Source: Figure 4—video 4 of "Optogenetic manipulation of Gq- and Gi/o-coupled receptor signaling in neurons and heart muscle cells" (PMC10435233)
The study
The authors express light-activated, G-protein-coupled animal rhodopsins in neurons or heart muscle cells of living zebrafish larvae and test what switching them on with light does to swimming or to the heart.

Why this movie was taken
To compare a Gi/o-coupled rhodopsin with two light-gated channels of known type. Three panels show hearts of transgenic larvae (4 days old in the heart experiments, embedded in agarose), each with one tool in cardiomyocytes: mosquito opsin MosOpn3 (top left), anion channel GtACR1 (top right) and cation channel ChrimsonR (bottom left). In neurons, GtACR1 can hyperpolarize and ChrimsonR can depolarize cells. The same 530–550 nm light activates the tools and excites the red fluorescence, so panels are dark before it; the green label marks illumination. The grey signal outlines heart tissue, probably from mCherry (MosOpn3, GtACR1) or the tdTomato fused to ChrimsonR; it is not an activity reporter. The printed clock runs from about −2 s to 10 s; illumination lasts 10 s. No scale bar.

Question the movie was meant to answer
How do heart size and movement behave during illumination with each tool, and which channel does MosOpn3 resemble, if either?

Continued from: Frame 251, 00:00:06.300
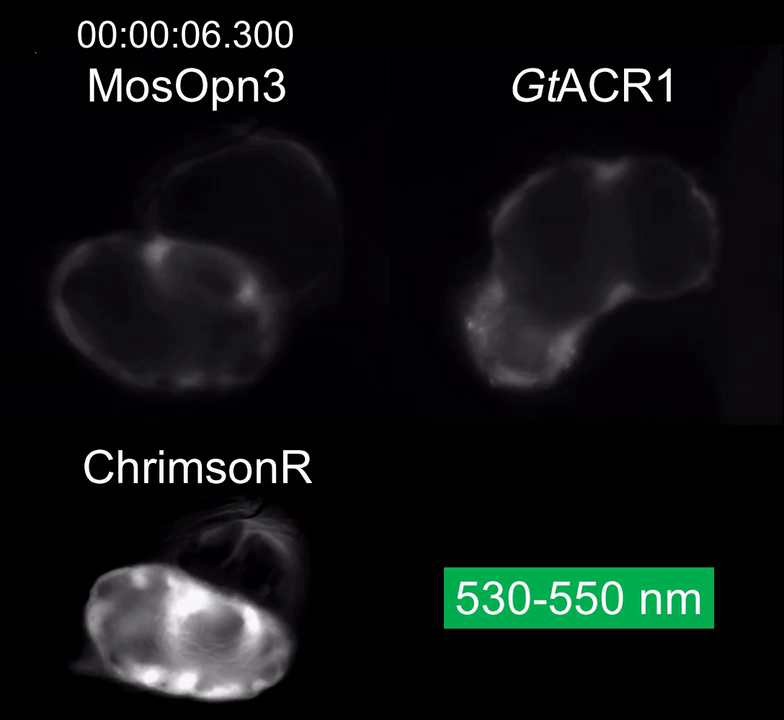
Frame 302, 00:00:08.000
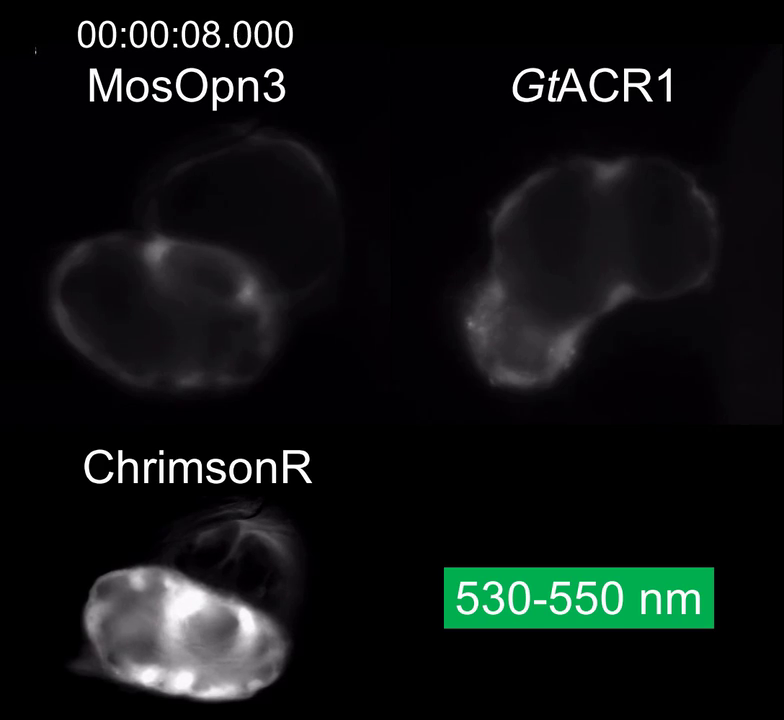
All three hearts remain arrested at eight seconds, with no stroke in any of them, so each tool still blocks coordinated excitation. The MosOpn3 ventricle has almost stopped expanding, gaining less than 1% in width: its free wall and atrioventricular patches practically hold still, as expected if filling pressure and passive wall tension now balance. Gi/o signaling, probably through GIRK channels, shows no visible loss of effect.

The GtACR1 heart is also unchanged. The paired bright patches at the waist between its two thin-walled lobes, which shifted during its last beat, could be the atrioventricular junction. Both lobes might then be filled chambers and the narrow, bright part the outflow end of the ventricle, a posture closer to MosOpn3's diastole than to contraction.

The ChrimsonR heart's brighter chamber keeps shrinking slowly, its outline losing about 3%, as the end nearest the dim chamber moves inward and draws that chamber along. The change is far too slow for a beat and runs opposite to the slow filling seen in the MosOpn3 heart, which fits rising tone in depolarized, inexcitable muscle, although voltage and calcium are not shown.

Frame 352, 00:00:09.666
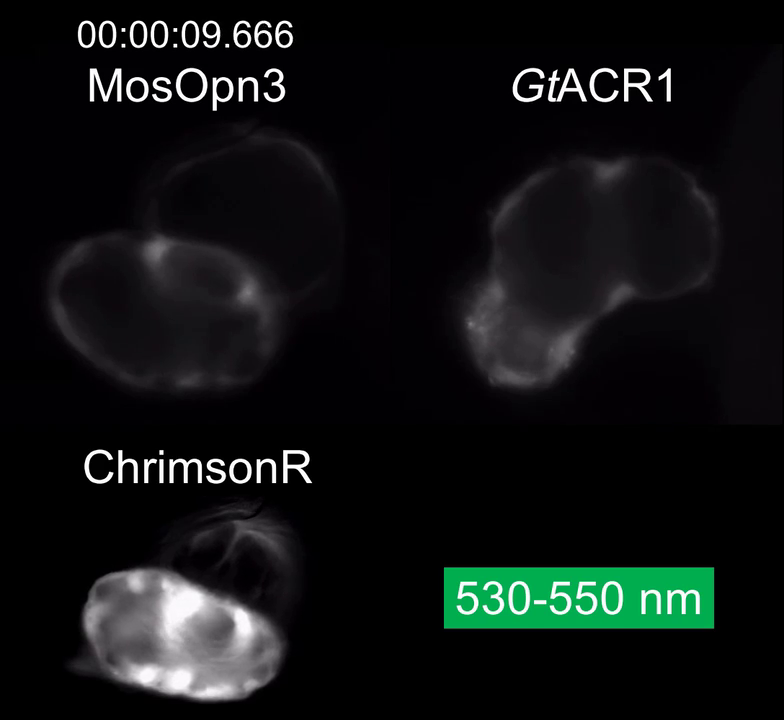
All three hearts remain arrested to within about a third of a second of the end of illumination, with no escape beat, so none of the tools visibly loses its effect while the light is on. The MosOpn3 ventricle and atrium hold their full shape, as expected if Gi/o signaling, probably through GIRK channels, keeps the muscle relaxed. The GtACR1 heart is also unchanged. In the ChrimsonR heart, the brighter chamber loses about another 3% of its outline and its dim neighbour shifts with it.

Posture makes GtACR1 the closer match to MosOpn3: in both hearts the thin-walled chambers are smooth and distended, as in relaxed, filled muscle. The ChrimsonR heart is more compact and slowly shrinking, and its dim chamber shows strand-like folds that could be buckled wall of a partly emptied chamber, which would fit depolarized, contracted muscle. This remains tentative, because neither voltage nor pre-light size is shown. How quickly each heart restarts in darkness would be informative, but the reporter would then be invisible.

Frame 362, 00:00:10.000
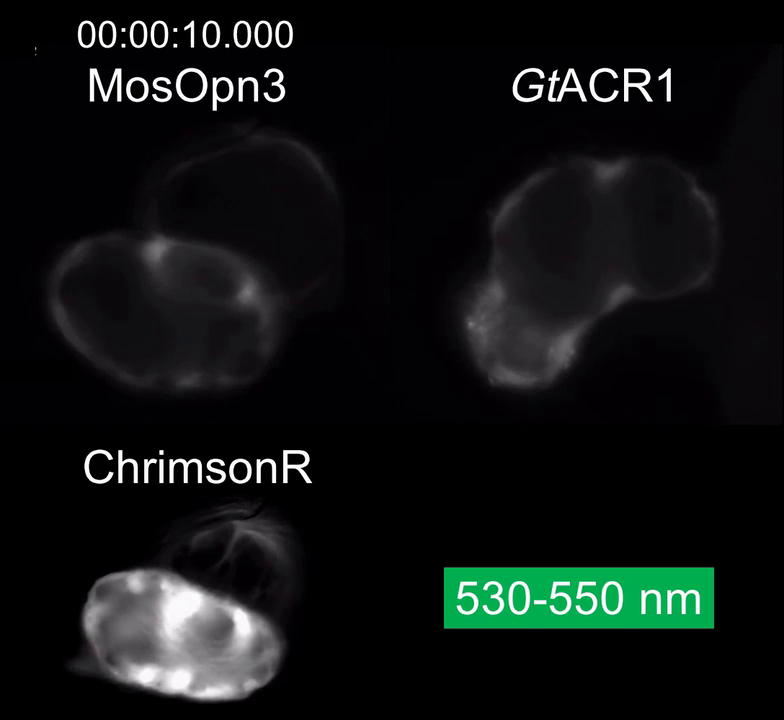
All three hearts remain arrested to the end of the ten-second illumination. No chamber fills, empties or shifts in this last third of a second, an interval in which roughly one beat would normally fall, so none of the tools shows any escape from its block while lit.

MosOpn3 therefore stops the heart within about a second and holds it relaxed and filled, as expected if Gi/o signaling keeps pacemaker and muscle cells below threshold, probably through GIRK channels. Its smooth, distended chambers resemble the GtACR1 heart more than the compact, folded ChrimsonR heart, so the likeness is to the anion channel. That supports inhibition by MosOpn3, but similar posture does not prove a shared voltage change: chloride current could silence cardiomyocytes by clamping them at a different potential. In the ChrimsonR heart, sustained depolarization with partly contracted muscle remains the best guess. Recovery in darkness is not shown, so reversibility stays untested here.

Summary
The larval heart pumps when a pacemaker-driven action potential crosses atrium then ventricle and calcium makes each chamber contract. Light reached all three hearts at about 0 s; earlier beating and size are invisible, and the cameras took only some eight or nine images per second. The MosOpn3 heart filled (0.13 s), ejected (0.23 s) and relaxed (0.37–0.50 s), then made no further stroke. Gi/o activation, probably through Gβγ-opened GIRK channels, would hold pacemaker and muscle cells below threshold. Its relaxed ventricle widened by about 8% from 0.5 to 10 s, mostly in the first seconds, consistent with passive filling. The GtACR1 heart also made a stroke, its two thin-walled lobes exchanging width at 0.13 s, and held nearly one posture from 0.23 s, its chloride conductance probably clamping the membrane. The ChrimsonR heart flattened at 0.13 s, partly refilled by 0.5 s and then stopped. Both its chambers drifted together, and after about 4.8 s its brighter chamber slowly shrank, as expected if cation current kept cells depolarized, inexcitable and increasingly tense. All three stayed arrested to 10 s.

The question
Largely answered, with one heart per tool. All three hearts complete at most one beat after light onset, stop within about a second and stay stopped to 10 s, so arrest alone does not discriminate. Size does: the MosOpn3 heart stops in diastole and enlarges, the GtACR1 heart keeps smooth, distended lobes and enlarges by only a percent or two, and the ChrimsonR heart's brighter chamber loses about a tenth of its outline between 4.8 and 10 s beside a folded neighbour. MosOpn3 therefore resembles the anion channel. In larval hearts GtACR1 lowered calcium and relaxed the muscle, while the cation channel KnChR raised calcium and contracted it (PMC10435232), which fits this grouping. Shared relaxation does not prove a shared voltage: GtACR1 arrested other heart cells by depolarizing them (PMC6304430). GtACR1's narrow thick-walled part may be a contracted chamber or the outflow end, and pre-light size is not shown.

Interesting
1. Each heart moved after light onset before stopping: the MosOpn3 heart until about 0.5 s, the GtACR1 heart until about 0.23 s, and the ChrimsonR heart until about 0.5 s. Brief pulses stopped larval hearts after roughly 0.24 s with GtACR1 and 0.21 s with ChrimsonR (PMC10435232), so even direct channels do not always stop a beat at once. Low confidence in any difference, because beat phase at onset differed and sampling is coarse. Test: trigger light at fixed phases during fast infrared imaging, with and without GIRK block.

2. The arrested MosOpn3 ventricle and atrium enlarged together, mostly before 5 s. Venous blood could be stretching relaxed muscle as pressures equalize. Moderately confident in passive filling. Test: track blood cells and chamber volume, and compare larvae with reduced blood volume.

3. The ChrimsonR heart did two things after stopping. First both chambers shifted together without changing size, probably displacement of the heart or larva. Later the brighter chamber shortened, its inner end moving about twice as far as its tip or more and drawing the dim chamber along. Slow tonic contraction is the likeliest cause, with tilt or falling filling pressure as alternatives. Moderate confidence in the shrinkage, low in its cause. Test: image calcium and voltage alongside a fixed body landmark, with and without a myosin inhibitor.

